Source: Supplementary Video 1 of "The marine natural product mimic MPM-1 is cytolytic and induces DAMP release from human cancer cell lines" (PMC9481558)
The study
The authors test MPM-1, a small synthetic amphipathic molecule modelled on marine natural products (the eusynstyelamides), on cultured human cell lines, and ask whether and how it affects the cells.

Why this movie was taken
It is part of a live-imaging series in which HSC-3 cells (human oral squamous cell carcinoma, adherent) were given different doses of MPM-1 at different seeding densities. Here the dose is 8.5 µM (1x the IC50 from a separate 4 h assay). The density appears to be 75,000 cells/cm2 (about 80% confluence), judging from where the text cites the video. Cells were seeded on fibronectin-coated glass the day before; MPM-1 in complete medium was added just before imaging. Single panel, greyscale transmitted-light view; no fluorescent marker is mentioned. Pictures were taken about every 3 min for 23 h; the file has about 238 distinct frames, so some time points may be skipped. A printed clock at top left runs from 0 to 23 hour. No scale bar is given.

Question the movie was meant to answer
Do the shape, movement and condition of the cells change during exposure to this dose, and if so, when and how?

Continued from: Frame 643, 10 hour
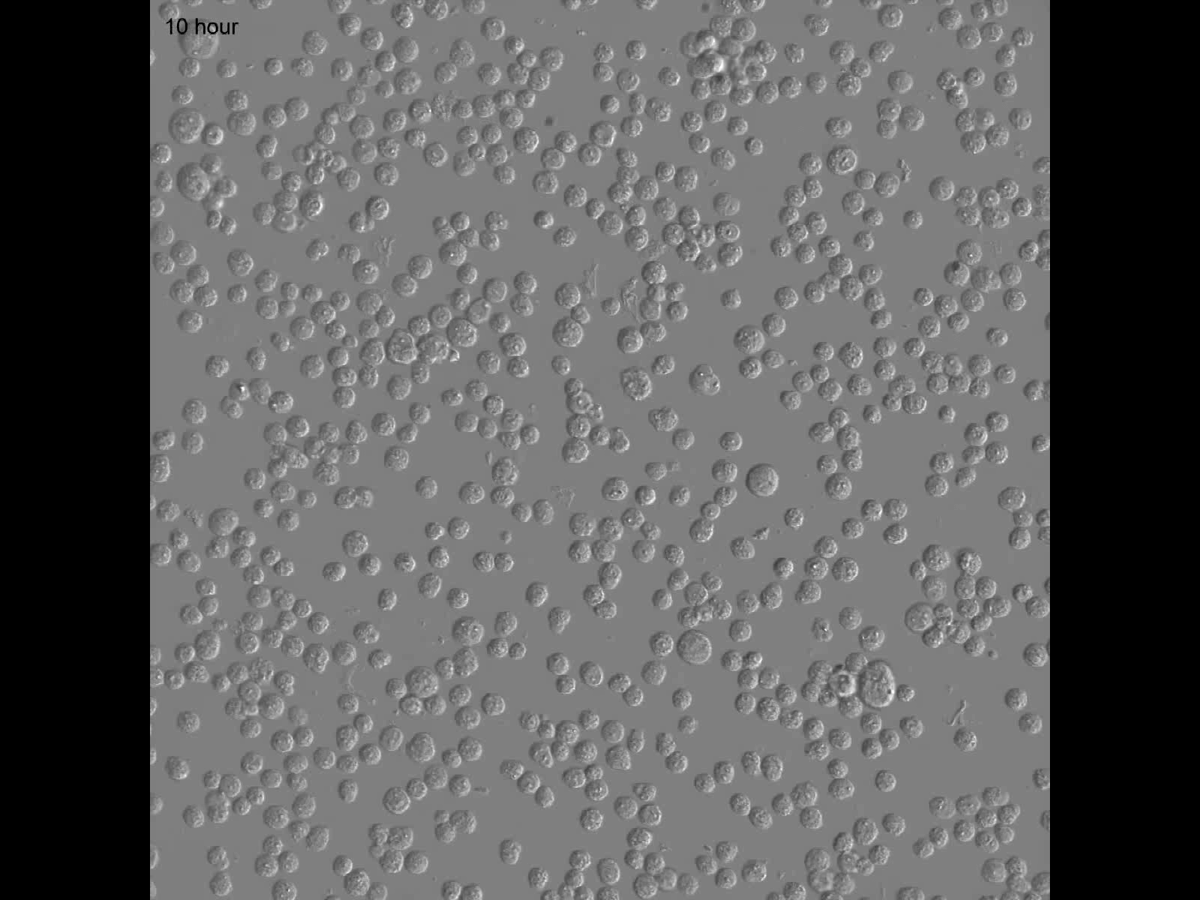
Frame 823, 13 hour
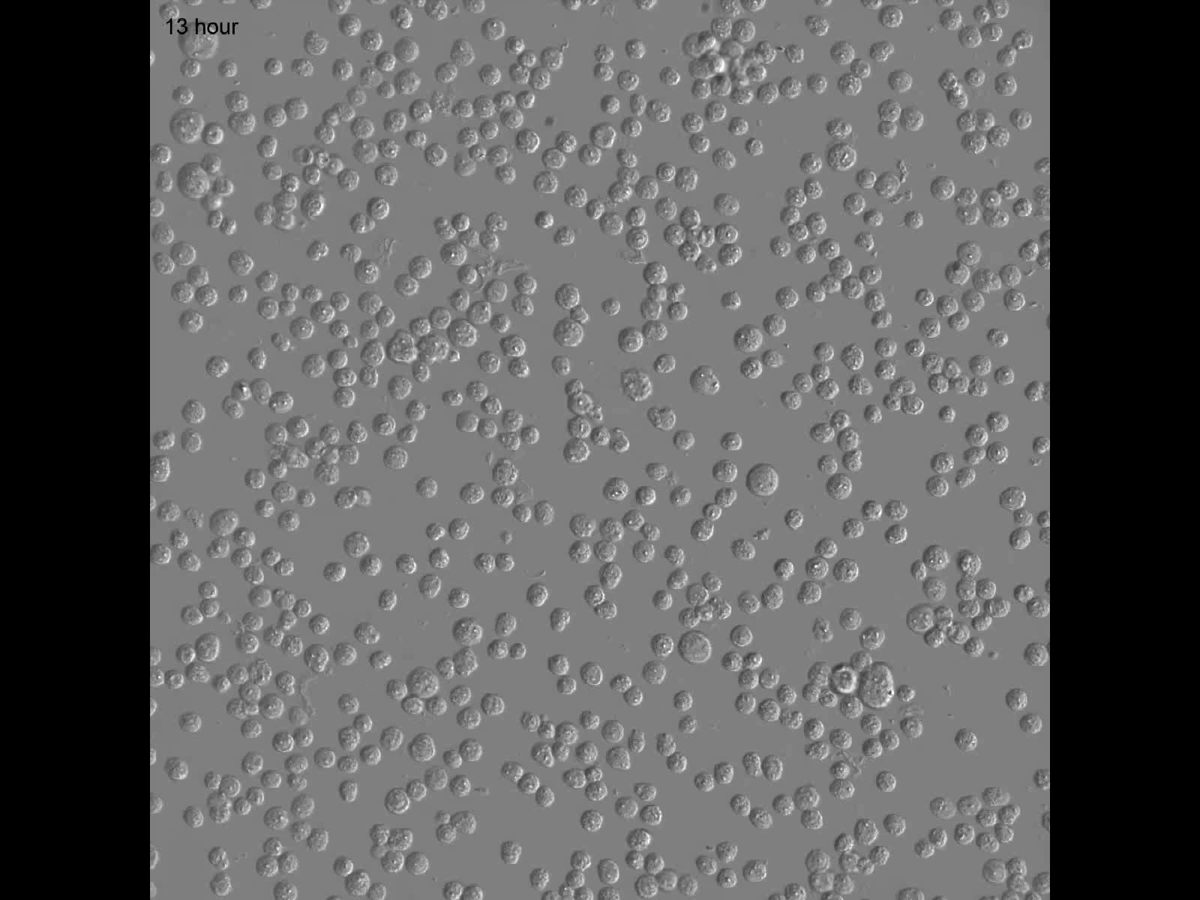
The HSC-3 population stays dead, and the main change over these three hours is a slow compaction of its remains. Almost every ghost keeps its place and central dot, while narrowing by about another 2% in diameter and gaining sharper, deeper relief. No cell visibly spreads, crawls, divides or fragments. This further supports irreversible lysis: without a working membrane or ATP the shrinkage is probably passive, as insoluble cytoskeleton and nucleus condense, although a slow focus change could add to the sharpening. Such remains cannot tell direct membrane attack by MPM-1 from rupture after organelle damage.

Only loose material travels: feathery strands leave the open gap beside a short chain of ghosts, drift across it while changing form, and come to rest against a neighbouring cluster. Cells around their path stay still, so they are probably membrane or matrix remnants carried by the medium, not crawling cells.

The rounded body against the large granular ghost keeps a strong rim, slightly crisper by the end, so its earlier paling may have been incomplete. Retained dense material or a small focus shift could explain this, and the other ghosts sharpen too; without spreading or movement, it does not show recovery.

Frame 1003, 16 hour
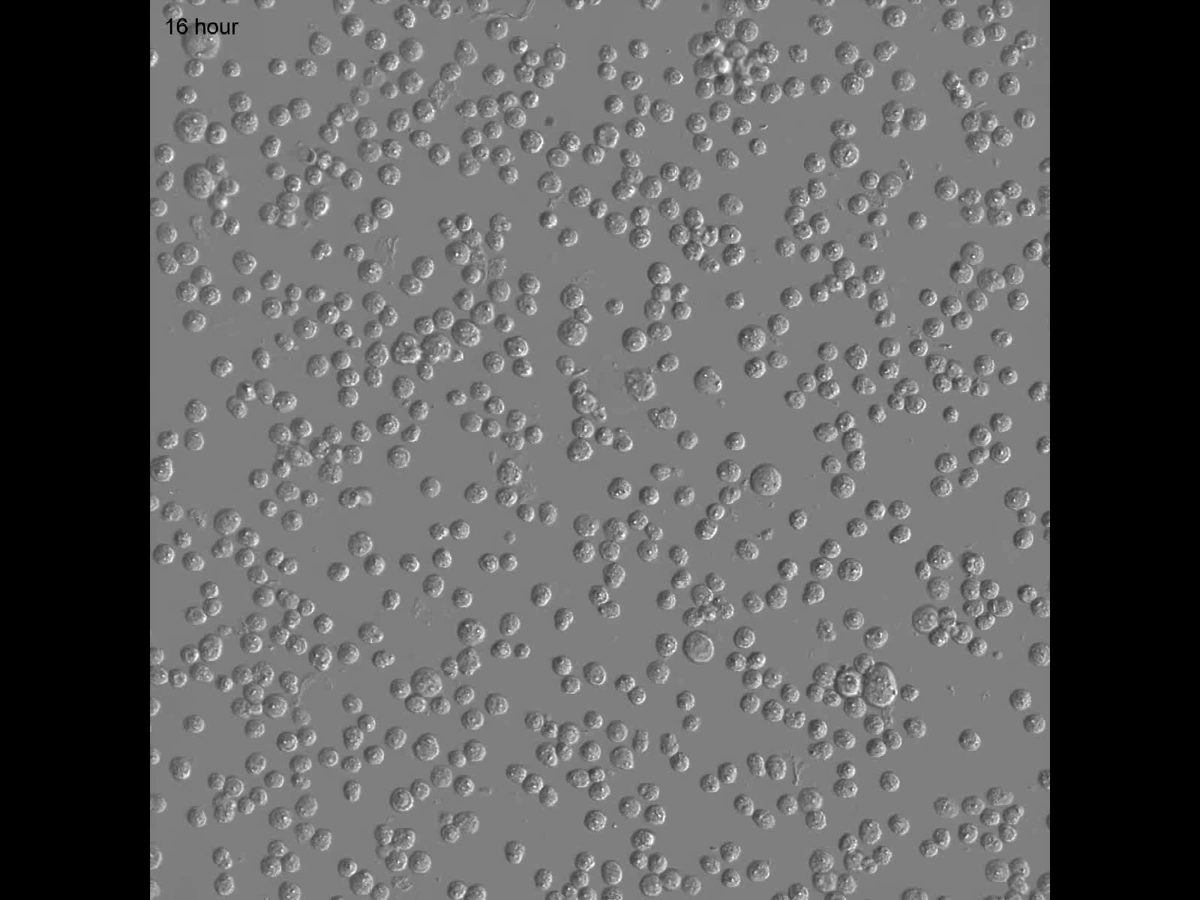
The HSC-3 population remains dead. Through these three hours no cell visibly spreads, crawls or divides, and almost every ghost keeps its central dot and neighbours, with only a small shift common to the whole field. The ghosts go on narrowing by about 2% in diameter while their relief deepens, so the insoluble remains are probably still compacting. Some ghosts that touched now stand slightly apart because each shrinks in place. No surviving cell has begun to recolonise the bare fibronectin, which strengthens the case for irreversible killing in this field.

More loose strands and specks appear in the gaps and change place, while ghosts beside them stay put. The remains are therefore probably still held by residual attachment to the fibronectin or to each other, even though active adhesion has ended. Some strands could be shed by slowly decaying ghosts, but they may equally have drifted in, since no ghost clearly breaks apart.

The rounded body beside the large granular ghost keeps its strong rim without moving or spreading, so retained dense material remains more likely than recovery. The remains add nothing on how MPM-1 breached the membranes.

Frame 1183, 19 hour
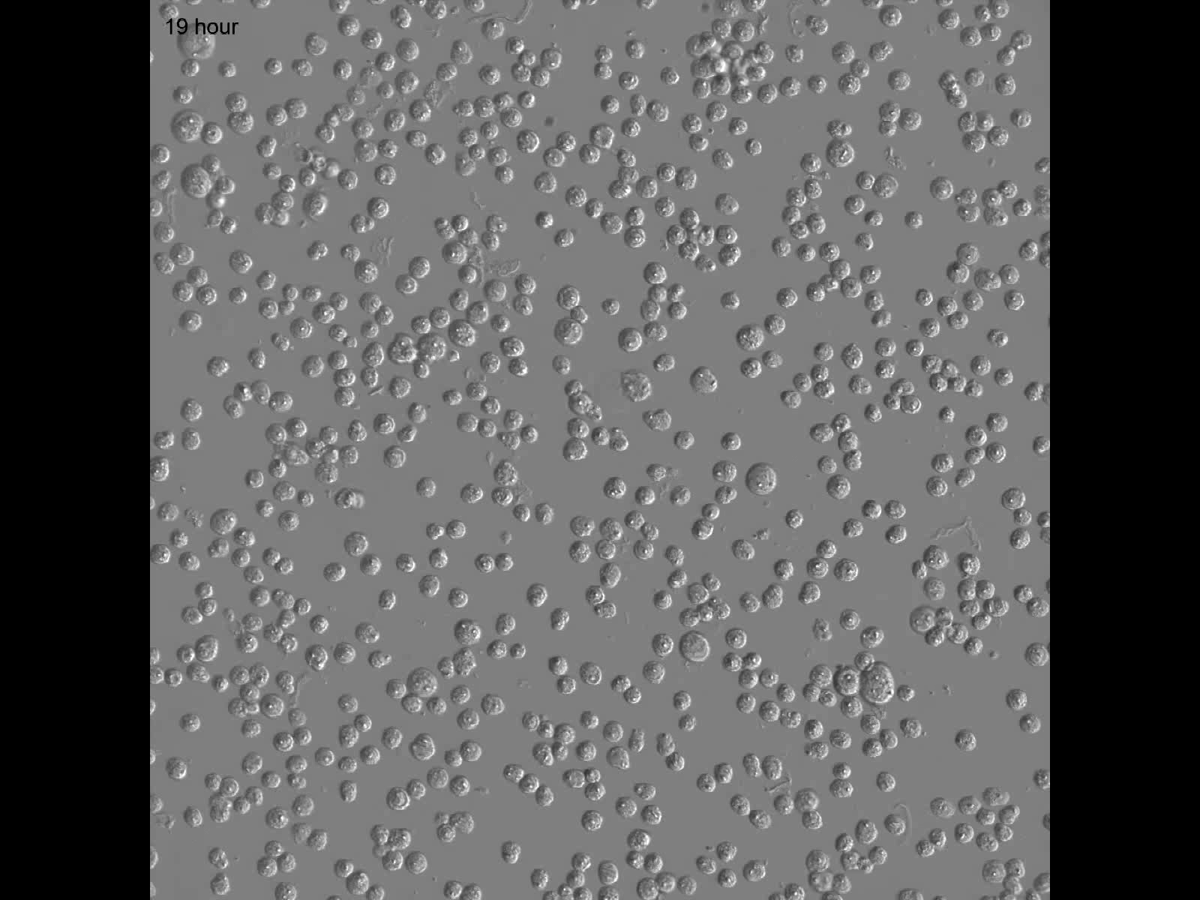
The HSC-3 population remains dead, with no sign of recovery or regrowth. Across these three hours no cell visibly spreads, crawls or divides, and nearly all ghosts keep their central dot and neighbours. Their slow compaction continues: outlines narrow by about another 1% and relief deepens further. Any survivor able to grip the fibronectin would have had ample bare surface to spread on, so its continued absence supports irreversible killing in this field, though not necessarily of every cell in the dish.

The rounded body beside the large granular ghost loses its bright inner ring early in the interval, but its overall contrast does not fall and its grain becomes clearer. It has therefore not lost more dense material in any visible way; it has probably settled or flattened towards the plane of the other ghosts, and it is not recovering.

Loose strands come and go between stationary ghosts, and a long one now lies above a cluster, while one feathery bundle stays in place. The fixed bundle may be adhesive or matrix remnants still bound to the coating, and the mobile strands probably drifting debris. These remains cannot reveal whether MPM-1 struck the plasma membrane or organelles first.

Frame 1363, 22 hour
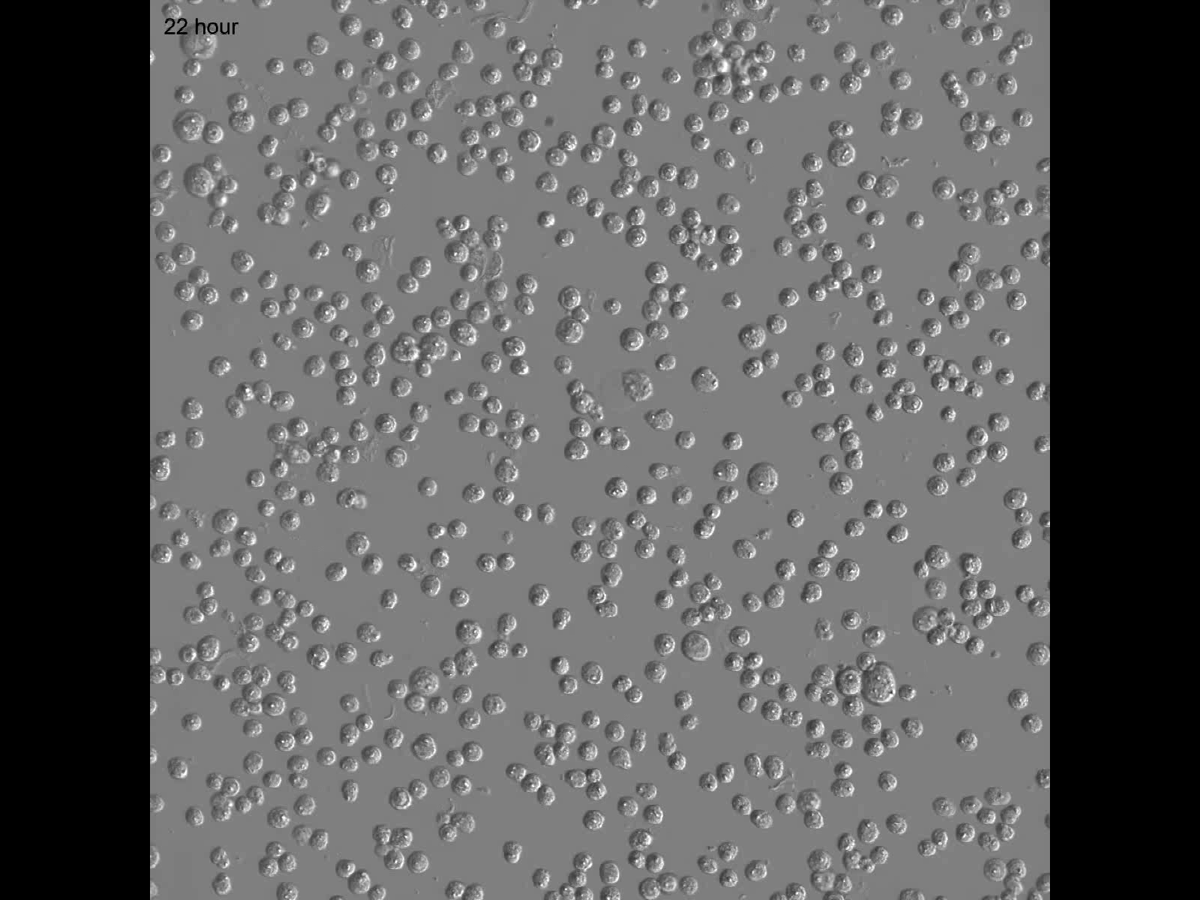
The HSC-3 population remains dead, and three more hours bring no visible spreading, crawling, division or regrowth onto the bare fibronectin. Nearly every ghost keeps its central dot and neighbours but is still narrowing slightly, with deeper relief. Since about 6 hours the ghosts have lost roughly 8% of their diameter without breaking up, so the insoluble cytoskeleton and nucleus resist decay while slowly condensing, and killing looks irreversible in this field.

A ragged sheet beside one ghost cluster swings from lying outward to hanging alongside it, yet stays attached, while the feathery bundle nearby keeps its place. Both are probably membrane or matrix remnants tethered to ghosts or coating, with the sheet moved by the medium; a long free strand elsewhere has gone. The rounded body beside the large granular ghost looks increasingly like the other ghosts, with grain and a central dot, and shows no movement or spreading.

The sequence therefore remains rounding, delayed lysis in a steep wave, then inert, slowly compacting remains. This fits necrosis, but whether MPM-1 first damaged the plasma membrane or organelles stays unresolved.

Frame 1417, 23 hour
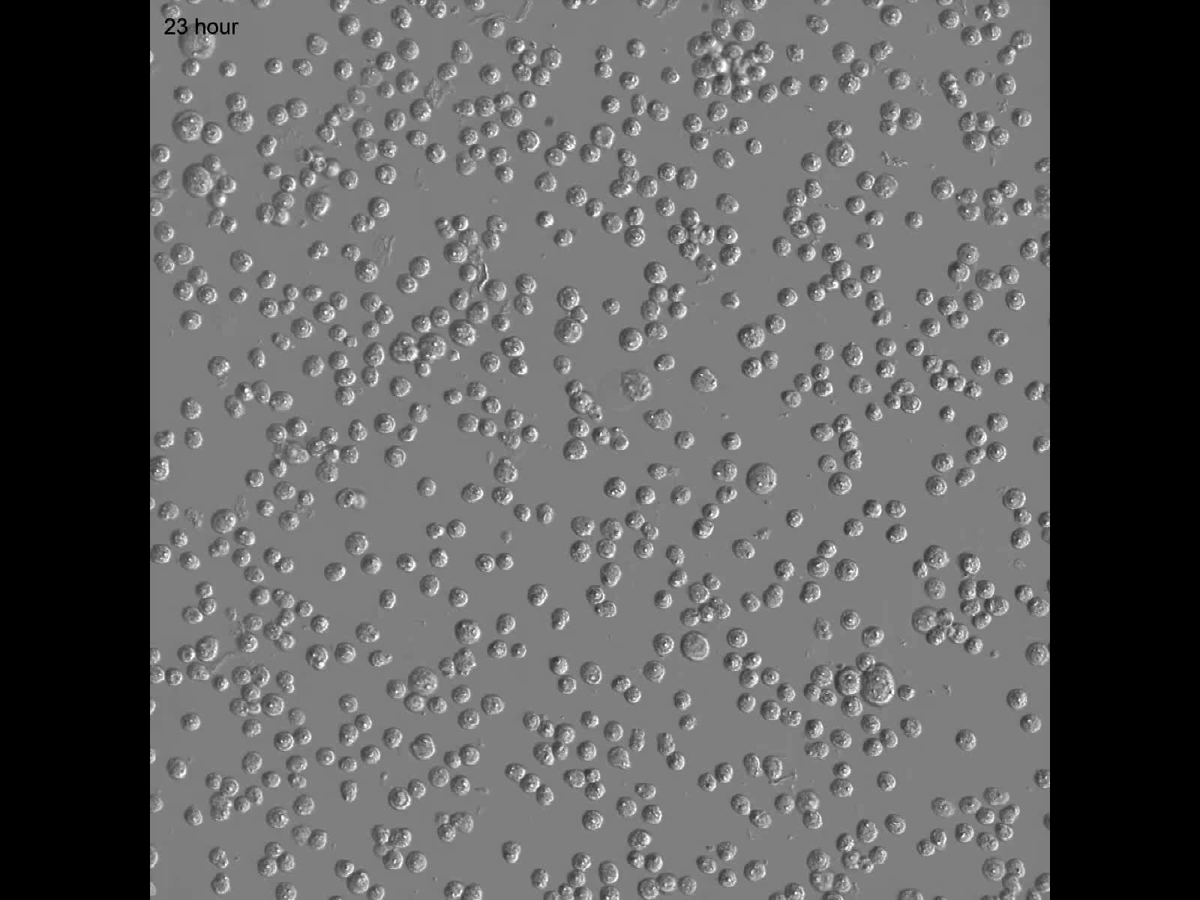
The HSC-3 population ends the film dead: over this last hour no cell visibly spreads, crawls, divides or recolonises the bare fibronectin. The ghosts hold their places, central dots and neighbours, and hardly change in width over so short a time, consistent with an insoluble cytoskeleton and nucleus that outlast the soluble cytoplasm.

Only remnants change. The ragged sheet beside its ghost cluster narrows into a sharp-edged strand in the first half of the interval, then largely holds that form while still attached. It has probably folded or turned edge-on in the medium; active contraction is unlikely because the ghosts around it stay still. The feathery bundle remains fixed, probably bound to the coating, while small loose specks come and go.

At this dose, then, cells remodelled and rounded first, then lysed in a delayed wave, mostly between late clock hour 3 and early hour 5, and their remains only compacted until 23 hours, with no recovery. Necrosis fits best, but this film cannot show which membrane MPM-1 damaged first or, without an untreated control, how much early rounding it caused.

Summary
HSC-3 cells spread by coupling integrins on fibronectin to actin, and survive by keeping their plasma membrane and organelles intact. At 0 hour the population was mixed, with many round, knobbly cells among flat and spindle-shaped ones. Over the first hour or so, surfaces smoothed and many cells flattened, extended and retracted, so adhesion and actin still worked. From late in clock hour 1, retraction outpaced spreading. By 3 hours most cells were smooth spheres in chains and clumps, probably because cell–cell contacts outlasted grip on the coating. Single cells then began to turn pale and grainy, consistent with cytoplasm leaking through a failed membrane. This became a steep wave from late in hour 3: half the cells were pale about a third of the way through hour 4 and about 99% by the middle of hour 5. Most cells failed between two pictures about 6 minutes apart, and one last straggler lost its contrast at about 8 hours. Until 23 hours the ghosts stayed in place with their central dots, shrinking by about 8% in diameter, and no cell visibly moved, divided or regrew. Necrotic lysis fits best.

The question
Shape, movement and condition all change at this dose. The movie clearly answers whether and when: cells still remodel at 0–1 hour, are mostly rounded by 3 hours, lyse mainly between late hour 3 and early hour 5, and are dead and only compacting at 10 to 23 hours. It answers how only partly. Rounding before in-place loss of contrast, without widespread fragmentation, favours necrosis over classical apoptosis. However, unlabelled images cannot show whether MPM-1 first breached the plasma membrane or damaged lysosomes or mitochondria. The companion film at half this dose helps: its cells also start mixed and partly round, but many stay flat for about 10 hours, then round and lyse in the same way mostly at about 12–15 hours. So the initial roundness is probably not specific to this dose and may include handling stress, whereas the rounding and lysis after hour 1 come much sooner at the higher dose. An untreated control is still needed to attribute all the death to MPM-1.

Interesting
First, cells lose adhesion well before they leak, then leak abruptly. This could mean early ATP loss, calcium entry or cytoskeletal failure, with rupture only past a threshold. I am confident of the order, not the cause. Imaging ATP, calcium, mitochondrial potential and a membrane-impermeant DNA dye together, with vehicle controls, would test it.

Second, some large granular cells become coarsely vacuolated and swell before rupture, around 3–4 hours; in the half-dose film vacuolated cells are common for hours before the wave. Swollen endolysosomes or macropinosomes are possible. Chemically related mimics swell lysosomes in HSC-3 cells, and a block of vacuolar acidification generally raises survival [PMC10098121], so a lysosomal route is plausible, with moderate confidence: vacuoles do not fix when a given cell here lyses. Lysosomal dyes, galectin-3 puncta and the same inhibitor with MPM-1 could test this.

Third, crowding does not visibly protect. Cells with three or more close neighbours lysed no later than isolated ones; near the end of hour 4, about 6% of crowded and 15% of isolated cells were still intact. Uptake per cell, cell size or cell-cycle stage could instead set the delay. Confidence is moderate, since dense piles are hard to read. Tracking lysis time with a labelled MPM-1 analogue at several seeding densities would test it.

